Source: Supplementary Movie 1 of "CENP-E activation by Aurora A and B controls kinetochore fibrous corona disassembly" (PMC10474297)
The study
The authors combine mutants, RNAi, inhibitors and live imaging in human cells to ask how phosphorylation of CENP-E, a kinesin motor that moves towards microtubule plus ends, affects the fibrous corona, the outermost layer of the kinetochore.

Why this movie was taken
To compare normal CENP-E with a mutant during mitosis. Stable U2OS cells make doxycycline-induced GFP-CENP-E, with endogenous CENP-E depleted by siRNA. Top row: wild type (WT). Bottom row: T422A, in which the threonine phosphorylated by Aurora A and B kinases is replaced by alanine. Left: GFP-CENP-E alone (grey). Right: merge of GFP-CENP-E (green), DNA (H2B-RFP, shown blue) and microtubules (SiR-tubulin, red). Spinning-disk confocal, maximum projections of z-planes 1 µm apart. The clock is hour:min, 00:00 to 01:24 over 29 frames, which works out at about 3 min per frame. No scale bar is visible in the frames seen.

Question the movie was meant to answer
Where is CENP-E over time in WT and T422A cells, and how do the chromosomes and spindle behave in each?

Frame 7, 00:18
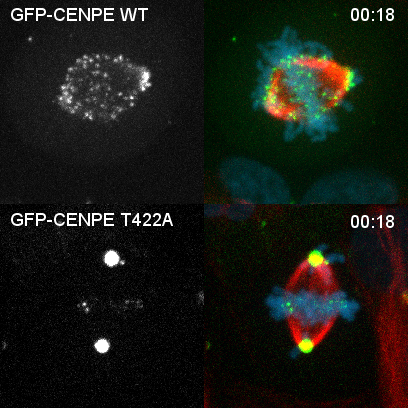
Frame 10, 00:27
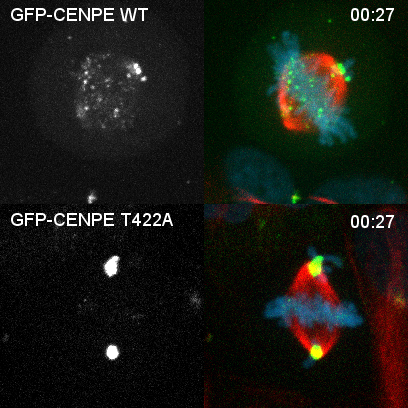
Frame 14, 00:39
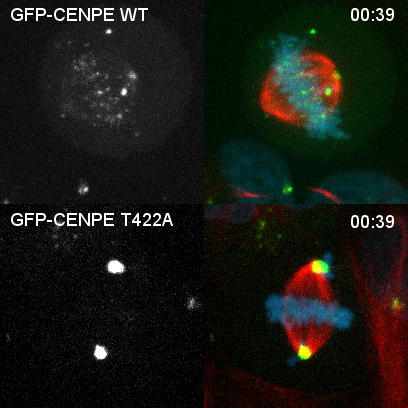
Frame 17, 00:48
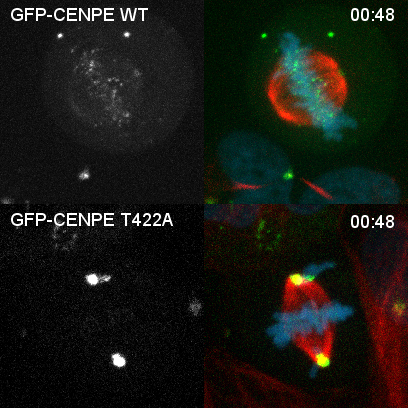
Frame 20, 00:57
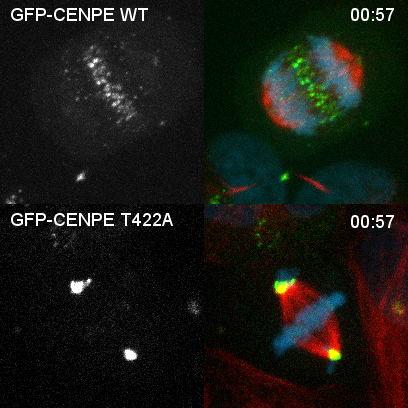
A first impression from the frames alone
The polar kinetochore's apparent escape at 00:45 may be the pole swinging away from it. My notes said a bright CENP-E spot separated from the cap at 00:45. Rough readings from the close-ups suggest another geometry. Between 00:39 and 00:45 the spindle reverses its backward rock and this pole sweeps sideways. The side lobe lags at 00:42, becomes a separate spot at 00:45, and moves much less laterally than the pole. By 00:48 the pole has nearly stopped and signal stretches between the two. So the motor-bearing kinetochore may not have walked equatorward at all. Chromosome drag or attachment to other microtubules may have held it while the pole moved, and dynein or an elastic link may then have reconnected it. That would weaken this event as evidence of residual T422A motility. It would also mean spindle rotation can test how tightly polar kinetochores are tethered.

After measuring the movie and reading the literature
Moving spindle pole widens gap to motor spot
In one cell, a gap between a spindle pole and a bright spot of mutant motor protein opened mostly because the pole swung away, but the spot was moving almost as fast, and later swings of the same pole did not leave a spot behind.

What could not be shown comes first. The idea that the spot was held still while the pole left it failed its test. So did the idea that swinging generally leaves spots behind. The pattern was not clearly repeated in either of two other cells. What remains is a geometric correction of one event at one pole.

In cells making CENP-E that Aurora kinases cannot phosphorylate, a few chromosomes stay at the poles, where the motor piles up. At 00:45 a bright CENP-E spot stands apart from one pile. Static neighbours move no more than 0.8 px, so the motions are real. The spindle rocks one way until 00:39, then reverses. In both 3-min intervals that follow, the pole's motion accounts for the gap's growth: +14.9 px from the pole against -10.0 from the spot, then +5.3 against -0.7. Both increases exceed an assumed 1 px position error. The first starts from a lobe fused with a saturated cap.

But the spot was not anchored. From 00:42 to 00:45 it travelled 8.4 px while the pole travelled 8.8, and a stationary spot is the worst of three simple models in both intervals. It ended 4.7 px nearer the plate, 1.3 px of which the cap shares. This axial part is within error and could come from tilt, so it neither shows nor excludes a small motor-driven or attachment-driven step. The pull-back at 00:48 is visible as bridging signal but is within error on its own.

Other swings disagree. At 00:48-00:51 and 01:06-01:09 the pole turned about 10 degrees and the gap shrank; over 11 intervals rotation did not predict gap change (r=0.21, p=0.53). A spot also stood off while the pole was slow.

Other cells are mixed. In Movie 5 a spot left the lower pole along the spindle, its axial gap growing from 11.8 to 22.6 px, and in one interval it moved about 11 px to the pole's 4. In Movie 8 a lateral gap opened during rotation, with pole and spot contributing alike, but the spot was lost between frames. So passive geometry cannot be extended to T422A cells generally, and neither case shows that CENP-E was the motor.

Figs 1a, 3a and 5e show these conditions without this analysis. The nearest paper opened, PMC12540731, used the same line and aligned spindles before analysis. Drag, tether and dynein are untested; they need kinetochore and centrosome markers and faster imaging.

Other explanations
1) Active equatorward walking by residual T422A motility as main cause here: about 10%. For: axial gap +3.4 px, spot-plate -4.7 px in 3 min. Against: axial change within error, gone by 00:51 (axial 0.9 px).
2) Microtubule attachment or polar ejection giving part of the shift: about 35%, compatible with the best explanation. For: about 15% of polar kinetochores are astrin-positive. Against: no attachment marker.
3) Tilt in a maximum projection: about 25% as contributor to the axial part. For: projected spindle length 85.7->81.9 px, equal to about 17 deg if all tilt. Against: it cannot easily give a 15.6 px gap.
4) Piece of the CENP-E cap rather than a kinetochore: about 20%. For: lobed, stringy caps in the siCTRL cell. Against: spot touches polar DNA.
5) Stage drift: excluded.

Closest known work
Nearest opened: PMC12540731 (keyword passages): same U2OS T422A line; polar chromosomes gather at centriolar poles. Images were rotated to a fixed spindle axis for processing, and no swing analysis was found in the passages read. Left as new: only the pole-versus-spot split of one event.
PMC10474297 (source, opened): polar chromosomes and T422A at poles; no motion split.
PMC12540835 (opened, keyword passages): CENP-E starts congression through end-on attachment; also aligns spindles.
PMC9101661 (review, opened, keyword passages): microtubule pivoting and polar chromosomes; no swing-lag event found.
Not opened: Koprivec et al. PMC12996568, spindle-elongation-driven microtubule pivoting rescuing polar chromosomes, known only from its title (opening failed); it could reduce novelty further. Tame et al. 2016, misalignment and spindle positioning, title only.

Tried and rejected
Stage drift: rejected.
Spot held in the cell: rejected for both event intervals.
Swing as general predictor: rotation r=0.21 (p=0.53), pole-away component r=0.10 (p=0.77); excluding the first interval both r=-0.28; n=11, one cell, lobe identity not secured. Spot and pole contributions are strongly opposed (r=-0.84, slope -0.94): the spot normally follows the pole, though part of this is built in by shared geometry.
A separate spot about 12 px from the cap at 01:00-01:06 while the pole moves <=3.6 px per frame.
Movie 5 lower pole, frames 21-24: axial gap 11.8->22.6 px; at 22->23 pole (+2,-3), spot (-4,-10). Cap near panel edge; one cell. The measure therefore can detect an axial departure.
Movie 8: mixed, identity lost.
First fit swapped cap and spot in frames 14 and 17, corrected before a check. Intensity transfer not measured: cap display-saturated. Error bars assume 1 px noise and do not cover identity errors.

